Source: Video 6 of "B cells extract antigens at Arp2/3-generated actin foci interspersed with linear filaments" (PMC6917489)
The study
B cells take up antigen from the surface of other cells through a contact called the immune synapse. The authors image F-actin on the synapse side of mouse primary B cells and human Ramos B cells, and test what two kinds of actin nucleator, the Arp2/3 complex (branched actin) and formins (linear filaments), do there.

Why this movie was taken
It is part of the work locating the nucleators in live synapses. A Ramos cell co-expresses ARPC2-mRuby (a subunit of the Arp2/3 complex) and Lifeact-GFP (labels F-actin). It is spread on a plasma membrane sheet, made from HEK293T cells, loaded with anti-IgM F(ab')2 as a surrogate antigen; the antigen is not shown. TIRF imaging, so only the region near the contact surface is seen. Left: ARPC2, grey. Middle: Lifeact, grey. Right: overlay, ARPC2 magenta, Lifeact green, overlap whitish. The printed clock is in seconds, 0.0 to 314.3, about 0.7 s per frame over 450 frames. No drug is mentioned. No scale bar is given.

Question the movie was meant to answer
Where is ARPC2 in the synapse relative to F-actin structures, and how do the two signals change over time?

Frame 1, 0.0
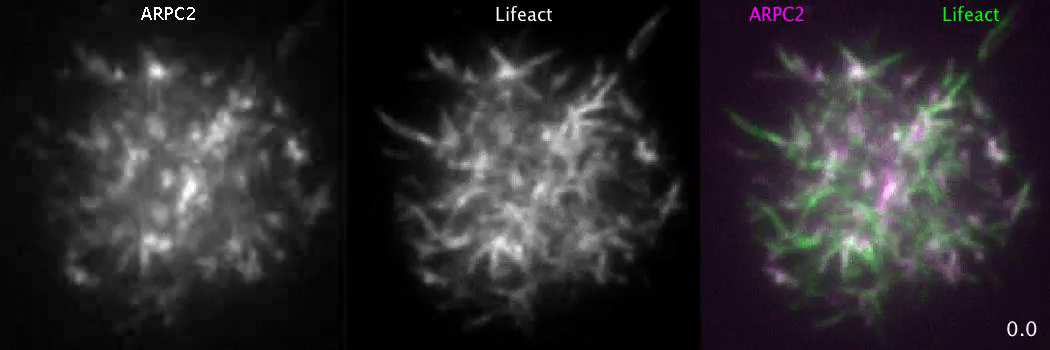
A B cell tests membrane-bound antigen by pressing a patch of its surface against the presenting membrane. B cell receptors bind antigen there, and their signalling remodels cortical actin, which in turn helps the cell spread, move receptors and pull antigen in. From other work, Arp2/3 nucleates branches on existing filaments and builds dense, pushing networks, whereas formins elongate unbranched filaments. ARPC2 here reports where Arp2/3 sits, and Lifeact reports total F-actin. The movie asks whether the complex marks particular actin structures and whether the two signals rise and fall together.

The Ramos cell has already spread on the anti-IgM-loaded sheet. Its F-actin forms compact foci scattered across the contact, joined by a mesh of short fibres, with spikes projecting from the margin. ARPC2 is concentrated in patches, many coinciding with actin foci. Several of these foci, including one at the margin and one in the lower half of the contact, have fibres radiating from them that carry much less ARPC2, as do the longest peripheral spikes. One patch near the centre is rich in ARPC2 relative to Lifeact, possibly a young site or one where the complex outlasts its filaments. The fibres may be formin-made or may grow out of the foci; a single frame cannot tell.

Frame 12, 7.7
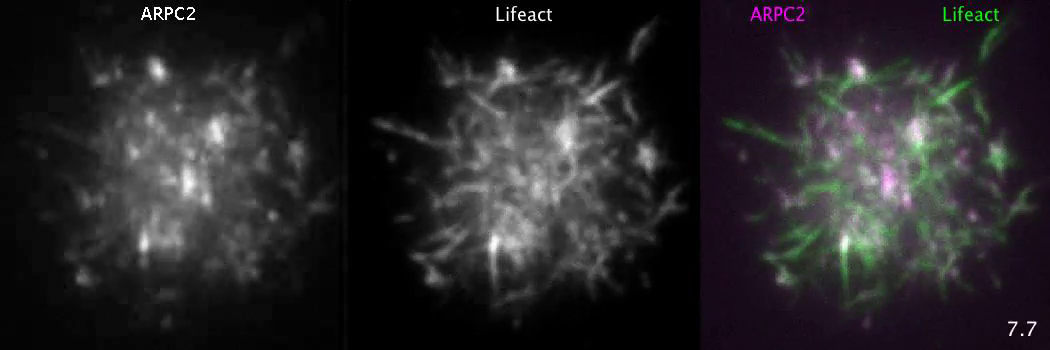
Over less than eight seconds the synapse rebuilds much of its fibre mesh, while several Arp2/3 sites stay in place. The marginal and central ARPC2 patches persist as nearby fibres appear, shift and vanish, so this actin turns over within seconds, through assembly, disassembly or movement out of the thin TIRF layer.

At the lower focus, ARPC2 narrows to a bright spot by about 3 s, and a straight fibre with less ARPC2 runs from it toward the margin. The marginal focus likewise gains an inward fibre at about 5 s, which has shortened by 7.7 s. Fibres emerging at established ARPC2 sites favour outgrowth from foci, perhaps by formin elongation, though sliding or capture of existing filaments remains possible.

Toward the upper side margin, an elongated actin bundle gives way to a compact focus where ARPC2 also brightens, suggesting local branching. The central patch stays rich in ARPC2 throughout, with a fairly steady Lifeact signal. Its excess of complex over actin is therefore sustained, not the passing state of a young site awaiting actin.

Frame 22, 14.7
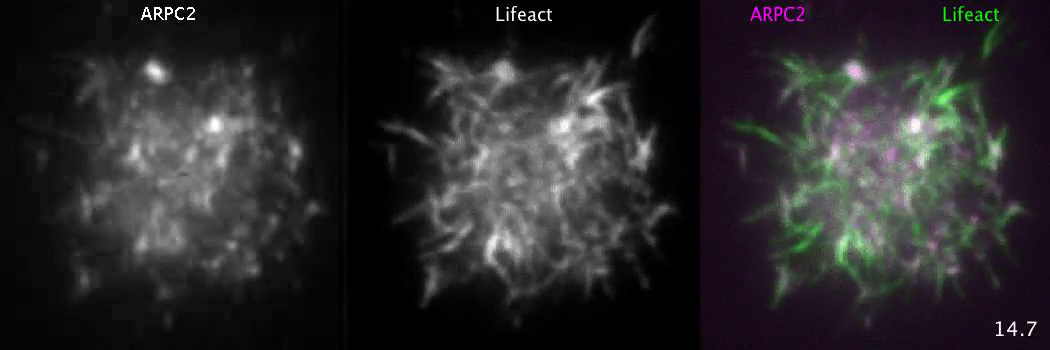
The Arp2/3 sites now follow different courses, suggesting that the complex is controlled locally, focus by focus. The central ARPC2-rich patch breaks into faint puncta by about 12 s, and its ARPC2 and Lifeact fall together from about 8 s. This fits dismantling of a branched network as a unit, although movement out of the TIRF layer would look the same.

At the lower focus, the bright ARPC2 spot dims from about 8 s to a smaller one, yet actin persists there as a fork of fibres reaching toward the margin. Those filaments evidently do not need a dense Arp2/3 patch to persist, although some ARPC2 stays at the base of one prong. Formins may elongate them, or they may be stable, bundled products of the focus.

The marginal focus keeps its ARPC2 while its inward fibre fades. The large inner focus swells in Lifeact near 9–10 s, then contracts around a compact ARPC2 spot. Midway across the contact, a site whose ARPC2 is already strong by about 8 s gains a clear actin focus at 12–13 s. There the complex leads filament build-up by several seconds, consistent with branching.

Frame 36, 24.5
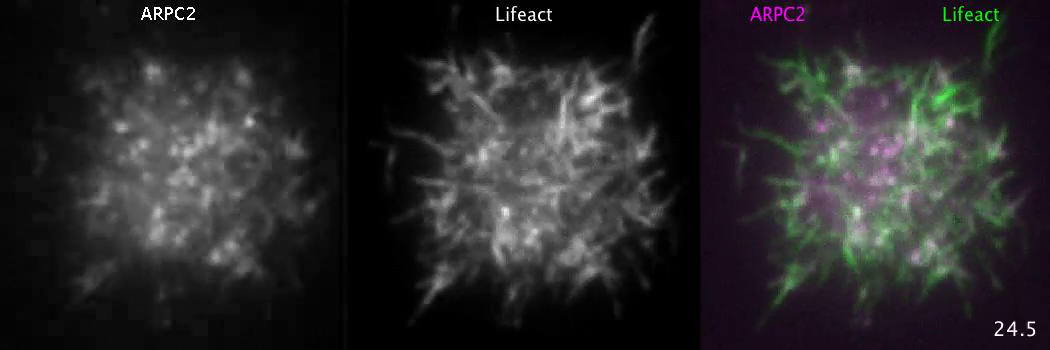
The synapse redistributes Arp2/3 from two strong foci to many small sites, so nucleation is relocated rather than lost. ARPC2 at the marginal and large inner foci falls over several seconds, while other sites brighten, arguing against bleaching as the main cause.

The inner focus opens into fibres as its broad ARPC2 patch shrinks. By about 17 s curved actin runs from it toward the centre, hooks inward at 19–21 s and then breaks up. A straight fibre toward the margin appears from about 21 s and is still there at 24.5 s. A smaller ARPC2 spot stays at the base of that fibre and partly recovers by 24 s, so the fibre forms while the complex is present rather than after it has gone. This fits a branched focus giving rise to linear actin, perhaps through formins, although rearrangement of existing filaments could look the same.

Beside the older fork, ARPC2 and Lifeact form a new focus together at about 18 s, and its actin is compact by 24.5 s as the fork loses definition. A peripheral cluster also gains both signals. Central ARPC2 puncta remain relatively actin-poor, so local complex abundance alone does not predict F-actin density.

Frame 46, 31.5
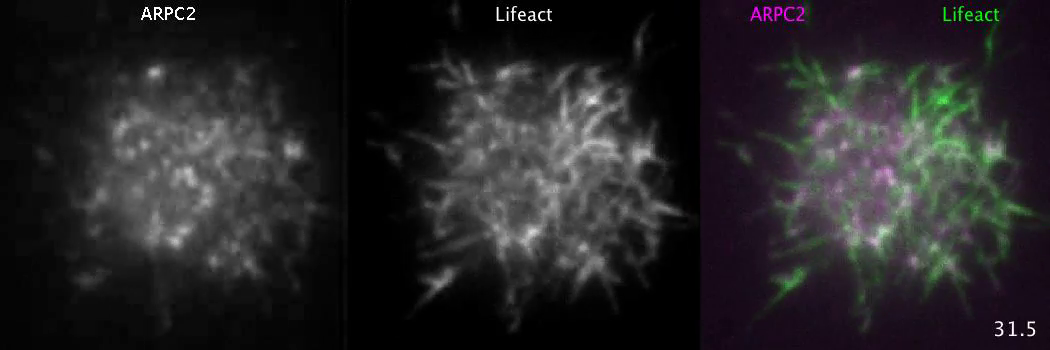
The synapse keeps shifting branched nucleation between sites while assembling linear actin beside them. The compact focus next to the old fork loses much of its actin by about 26 s. A neighbouring Y-shaped actin structure becomes prominent from 28 s and carries strong ARPC2 at 30–31.5 s, so branching has probably resumed a short distance away. Two peripheral foci also strengthen in ARPC2 and Lifeact.

At some sites actin declines before the complex. A focus to one side of the centre peaks in Lifeact near 26.6 s, then fades while its ARPC2 puncta remain visible at 30 s. The central ARPC2 puncta form a hook, matched briefly by hooked actin at 28–30 s. That weakens my reading of this region as merely dismantling: Arp2/3 there may undergo repeated rounds of activity.

On the opposite side, a curved cable appears around 28 s and persists without a matching bright ARPC2 band, as expected for formin-made or bundled filaments, though its origin is unresolved.

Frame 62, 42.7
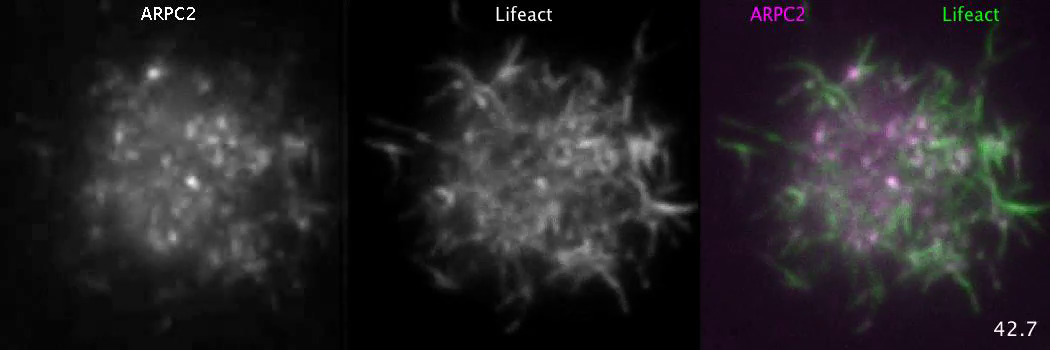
The synapse converts actin in both directions here: one Arp2/3 focus yields a cable and disperses, while a fibre-rich region becomes punctate. By 33.6 s the Y-shaped structure has become a curved cable around the central region, with ARPC2 concentrated at its base and less along its arm. The cable forms while ARPC2 at the base is still gathering, to a peak near 35 s, so focus and fibre overlap here rather than follow one another. Base ARPC2 declines by about 39 s, and the cable then fragments and is gone by 42.7 s, outliving its ARPC2 peak only briefly.

On the opposite side, the curved cable and neighbouring parallel fibres, poor in ARPC2, shorten and give way by 42.7 s to a mesh of small foci and rings with ARPC2 puncta. Existing filaments probably serve there as mothers for new branches, so foci need not always come first.

The central ARPC2 hook resolves into one bright punctum, now with its own actin focus, supporting renewed activity. The marginal focus regains strong ARPC2 as fibres flank it, whereas a persistent bundle at the far margin stays ARPC2-poor.

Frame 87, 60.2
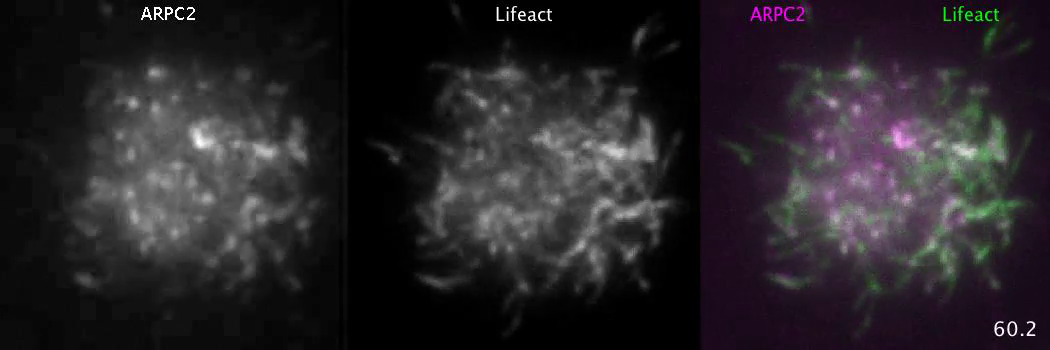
The synapse builds new branched networks in the inner contact and toward one margin while older Arp2/3 sites decline, and the two new sites differ in how much actin they gain. Near the margin, ARPC2 gathers at about 52 s and peaks as a compact spot near 55 s. Lifeact rises almost together with it but stays high through 58 s, about 2–3 s longer, as actin joins a broader marginal network and ARPC2 spreads into a band by 60 s. That order fits branching followed by filament growth, although rearrangement could contribute. The inner patch gains ARPC2 from about 48 s to 60.2 s with only a modest actin increase, so complex abundance again fails to predict F-actin density.

Between these sites and the lower margin, a long ARPC2-poor fibre links a peripheral spike to an actin focus by 48 s, breaks into short segments by 52 s, then gives way to a thicker bent cable by 60.2 s. The outer limb of that cable is ARPC2-poor but its inner limb carries ARPC2, so branching as well as formin elongation, bundling or re-entry into the TIRF layer could explain it. The central punctum and marginal focus lose ARPC2; at the centre, actin fades first.

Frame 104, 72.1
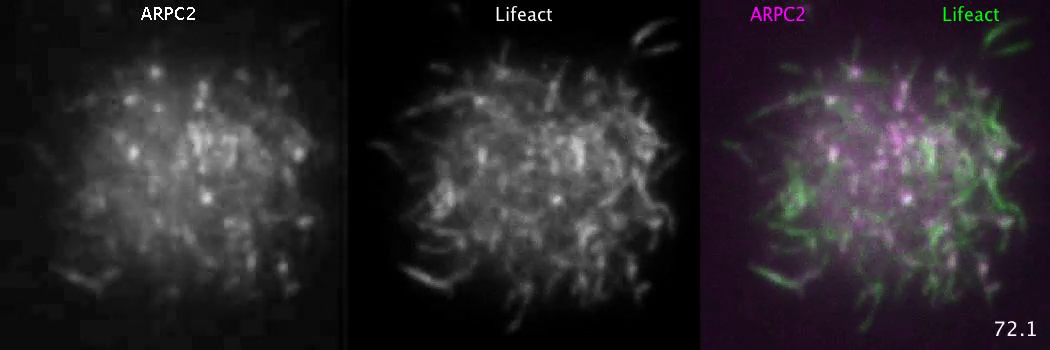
The synapse breaks up its strongest inner Arp2/3 patch and builds a dispersed branched network beside it. That patch opens into a small ring by about 64 s and splits into puncta by 68 s, while ARPC2 and Lifeact spread together through the neighbouring inner contact. Actin there condenses into a bright short bar by 72.1 s, so the complex-rich patch may have seeded nearby growth, although independent activation is equally possible.

Near the centre, a small site that already held ARPC2 at 60 s gains both signals together from about 66 s. It is compact by 70 s and has no obvious fibres yet, as expected when branching is renewed in place. Toward the margin, an ARPC2 spot at 66 s becomes a line of puncta along a short fibre by 70 s. A persistent peripheral bundle also carries ARPC2 along its length, whereas bright fibres beyond the contact do not, arguing against simple bleed-through; linear shape alone therefore does not identify formin-made actin. The thick bent cable, ARPC2-poor only in its outer limb, fragments by 70 s and is largely gone by 72.1 s.

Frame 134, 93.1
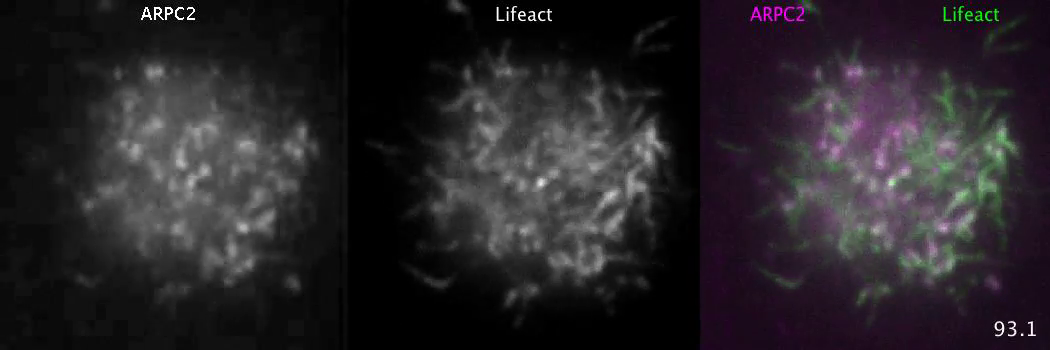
The synapse builds an actin ring beside its inner branched patch, then strengthens Arp2/3 toward the lower contact. At about 79 s ARPC2 puncta cluster in a rosette beside a compact actin focus. By 82.6 s actin loops out from that focus, and by about 85–86 s it forms a bright ring on the margin side of the rosette; the ring flattens by 89.6 s and loosens into a fibrous mesh by 93.1 s. The ring carries ARPC2 in spots on its sides, with stretches between them that are poor in it, and the rosette is still present at 88 s. This fits branched seeds feeding linear growth, perhaps through formins, without the patch itself being used up, though cables could also have been pulled or bundled into a ring.

Not every focus makes an obvious cable: near one margin, Lifeact peaks at about 79–80 s and ARPC2 about 2 s later, and both fade. The central focus loses most of its actin by 79 s without visible fibres, while its ARPC2 spot persists to about 88 s, so compactness alone did not predict outgrowth.

From 89.6 to 93.1 s, thick short bars and a small actin ring gain prominence toward the lower margin with ARPC2, suggesting fresh branching there.

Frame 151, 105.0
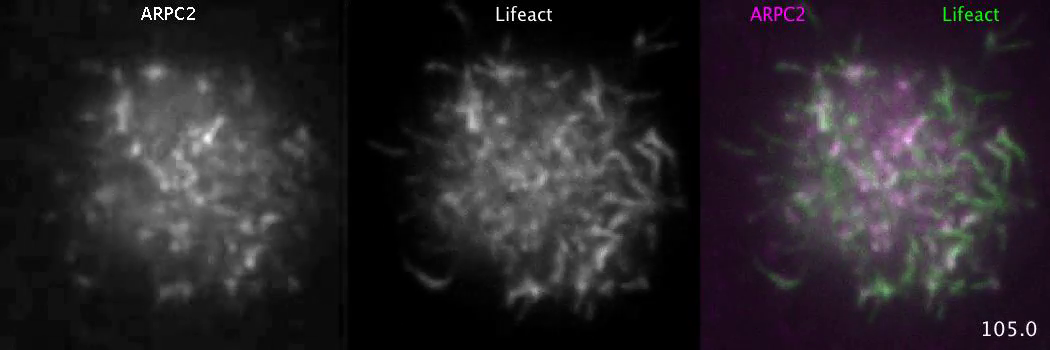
The synapse opens its lower branched network into separate fibres while Arp2/3 gathers again in the inner contact. The small lower ring loses its outline between about 97 and 101 s, and by 105.0 s roughly parallel bars and fibres occupy its place. ARPC2 is reduced to scattered puncta there, though some bars still carry it. This repeats the focus-then-fibre order, with either new elongation or rearrangement of ring filaments possible.

The central actin focus stays bright in both signals from 93 s to about 101 s beside a ring-like mesh, apart from momentary dips, then both weaken by about 104 s. One site thus holds its complex and its filaments together for some ten seconds before losing both. By 105.0 s a bright ARPC2 bar appears nearby with only modest Lifeact, so complex abundance still does not predict actin density.

Near the opposite margin, an actin loop at 99.4 s gives way to a straight bar that carries ARPC2 along its length, another warning against equating linear shape with formin activity. By contrast, a wavy cable extending across the outer contact from about 101 s is ARPC2-poor, probably formin-elongated or bundled.

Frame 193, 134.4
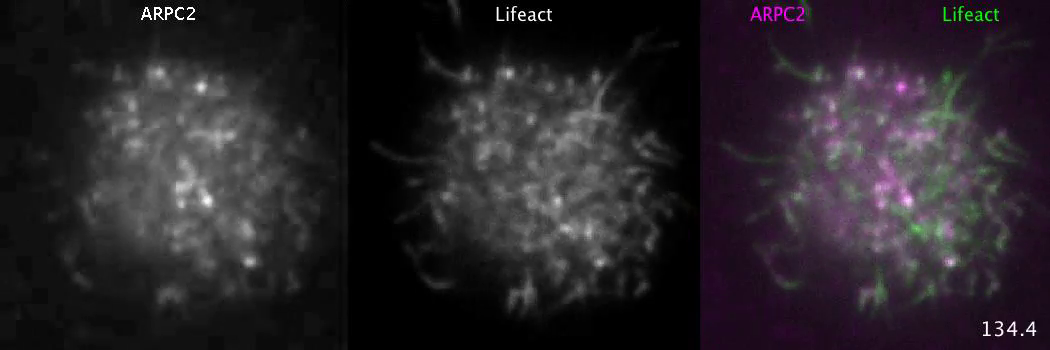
The synapse trades much of its linear actin for scattered foci, and one inner Arp2/3 site now gives the clearest case of fibres forming around an established focus. ARPC2 and a small actin punctum are both there by about 115 s. Actin spreads into a short bar by 124.6 s, then at 129.5 s forms a bright aster with fibres radiating from an ARPC2-rich core. By 134.4 s the arms are largely gone, but strong ARPC2 remains. A stable branched core probably supports short-lived filaments, perhaps formin-elongated, although capture of nearby filaments could also make an aster.

The ARPC2 bar that was actin-poor at 105.0 s gains Lifeact by 109.9 s, so the complex can lead actin there. The site then reshapes repeatedly before dispersing by 134.4 s.

Toward the lower margin, long fibres give way to puncta, and ARPC2 strengthens where a fibre ended, suggesting renewed branching on existing filaments. Near the opposite margin, a crossed bundle becomes a long, ARPC2-poor fork, while a neighbouring ARPC2 spot brightens with little actin.

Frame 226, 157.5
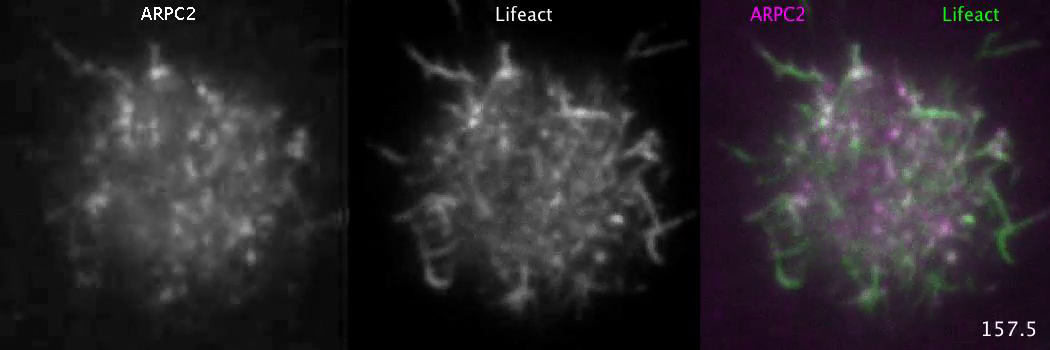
The synapse moves its dense actin from the inner contact to the periphery, as inner Arp2/3 disperses and cables thicken near the margin. The aster's ARPC2-rich core stays bright to about 139 s, then weakens and leaves only small puncta by 150 s, so that branched core was durable but not permanent.

Near the earlier fork, ARPC2 and Lifeact are brightest in a compact focus at about 138–141 s. A straight, ARPC2-poor fibre appears on its margin side by 142 s and thickens through 157.5 s as the focus fades. This repeats the focus-then-fibre order, perhaps through formin elongation. The fork, which at 142–146 s runs on into a thin fibre beyond the contact, disappears over the same period, so its filaments may have been rebundled instead.

At one margin, ARPC2 peaks in a focus near 146 s, and by 157.5 s a short spike projects from it, carrying some ARPC2. Elsewhere a bent peripheral cable thickens with little ARPC2, while a neighbouring ARPC2-positive focus extends spikes. A hooked, ladder-like array also forms, with ARPC2 mainly at its inner end, consistent with linear growth from a branched base.

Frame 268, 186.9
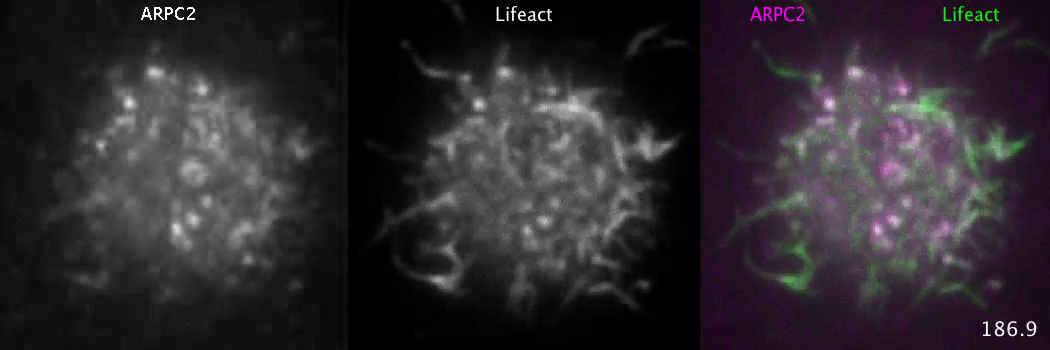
The synapse gathers ARPC2-poor actin into cables around its edge while Arp2/3 resolves into discrete, mostly inner foci. At one side margin, ARPC2 and Lifeact share a compact focus from about 162 to 172 s. A thin spike already runs outward beside it at 160 s; as ARPC2 in the focus fades by 177 s, the spike becomes a longer, thicker fibre joined to the site and still present at 186.9 s, with faint ARPC2 along it. Fibre and focus coexist here, so filaments may have been added to or bundled onto an existing spike rather than started after the focus.

The thick straight cable contracts into a triangular cluster by 167 s, bristles with fibres at 177 s, then becomes an arc along the margin by 186.9 s. It stays ARPC2-poor throughout, so existing filaments were probably rebundled, perhaps by myosin or crosslinkers. A neighbouring ARPC2 spot persists with little actin. The hooked array is likewise rebuilt, first as a spike, then as curved loops.

In the centre, ARPC2 and actin form a focus by 172 s; by 186.9 s ARPC2 there is ring-like with only modest actin, as two lower foci brighten in both signals.

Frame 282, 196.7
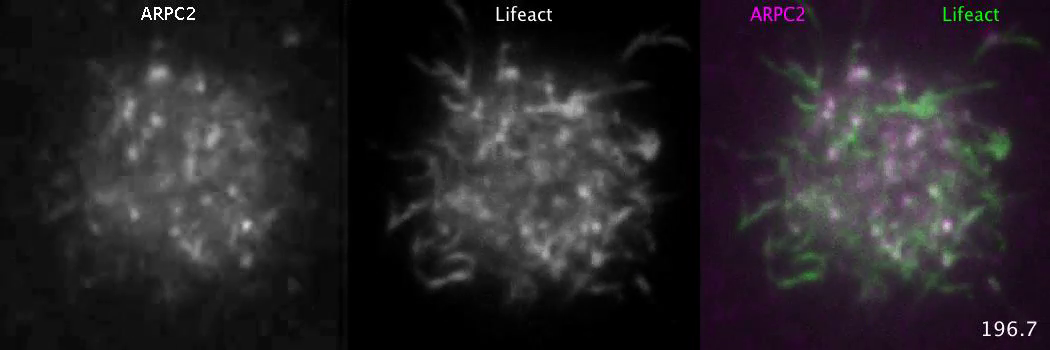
The synapse converts a group of inner Arp2/3 foci into a short actin bar, while its ARPC2-poor cables mostly rearrange. Inside one side margin, ARPC2 puncta and small actin foci are paired by about 192 s. The foci line up by 193 s, and by 195.3 s actin forms a straight bar with ARPC2 still in spots along it; by 196.7 s the bar is loosening. Branched seeds probably fed filaments that joined up, although crosslinking of neighbouring foci could make the same bar.

The central ARPC2 ring disperses by about 193 s. The two lower foci also fade, and a fibrous actin mesh with a V-shaped ARPC2 band develops nearer the margin, so branching has probably moved outward. A neighbouring ARPC2 spot brightens from about 189 s with only moderate Lifeact.

The marginal arc gathers into a compact cluster by 192 s, then straightens into a bar with an outward spike, while a forked peripheral spike rounds up. Both stay ARPC2-poor, supporting rebundling or contraction over new branching.

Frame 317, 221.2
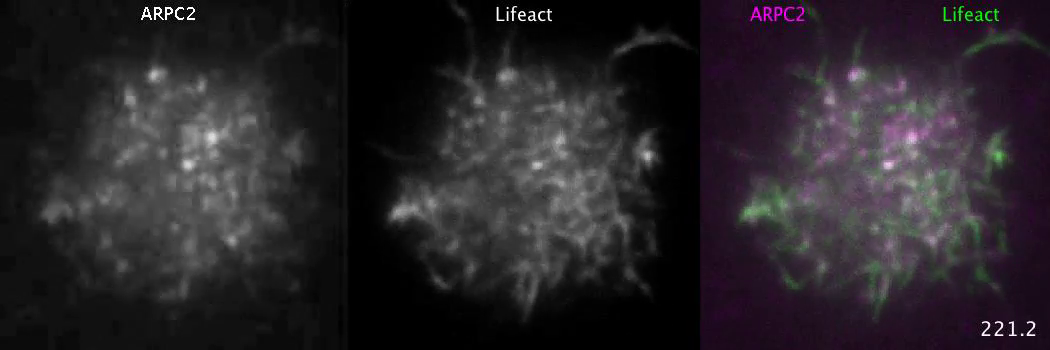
The synapse dismantles its largest peripheral cables into a finer mesh while branching resumes at the centre and one side margin. In the central contact, ARPC2 and Lifeact share a bar by about 201 s. The bar shortens until a compact focus dominates its lower end at 212.8 s, and two foci with both signals remain by 221.2 s. This runs opposite to focus-then-fibre, so a linear Arp2/3-rich array can also condense or be pruned to its branched sites.

At the side margin, an ARPC2-poor spike becomes a forked array, then a broad cluster that gains ARPC2 from about 209–213 s, probably through branching on existing filaments. The neighbouring loops join into a closed ring by 200 s, open, then fragment.

The marginal bar thins, and at about 201–209 s it is continuous with a long, ARPC2-poor fibre beyond the contact, as the fork had been earlier. Such outer fibres may therefore be protrusions of this cell rather than separate objects. The link breaks by about 213 s. At the lower margin, an ARPC2-containing bundle thickens by 217 s and ends as outward spikes with weaker ARPC2.

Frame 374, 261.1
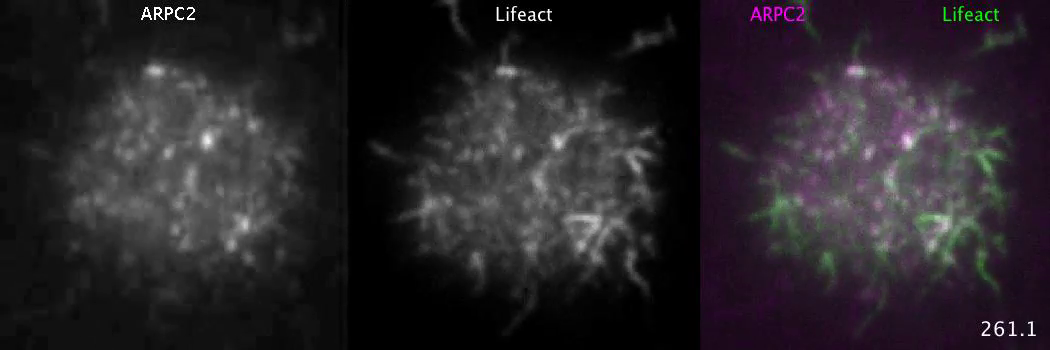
The synapse sustains branching at one inner site for over 30 s, and an ARPC2-poor cable forms beside it. One of the two central foci is bright in both signals at 224 s. Its Lifeact then drops by 228.2 s while ARPC2 stays strong, and actin fills in again, so that both share a bar-like cluster at 234.5 s: filaments turn over while the complex holds its place. The cluster is a compact focus by 247.8 s and peaks in both signals near 255 s. By 261.1 s it has dimmed but keeps its ARPC2, while a curved, ARPC2-poor cable runs from it and loops past a second inner focus. Fibres thus appear without the complex leaving; formin elongation or capture of neighbouring filaments could both explain the cable.

The side-margin cluster bristles into an aster by 228.2 s, sends out a long spike by 247.8 s, and thins by 261.1 s as its ARPC2 dwindles. Near the lower margin, a thick ARPC2-poor bundle collapses into a small cluster between 234.5 and 240.8 s, more like contraction or disassembly than branching. On the opposite side, an actin triangle forms within about 6 s of 261.1 s, with ARPC2 concentrated in spots. The upper marginal focus, weak at 240.8 s, regains both signals, indicating renewed branching there.

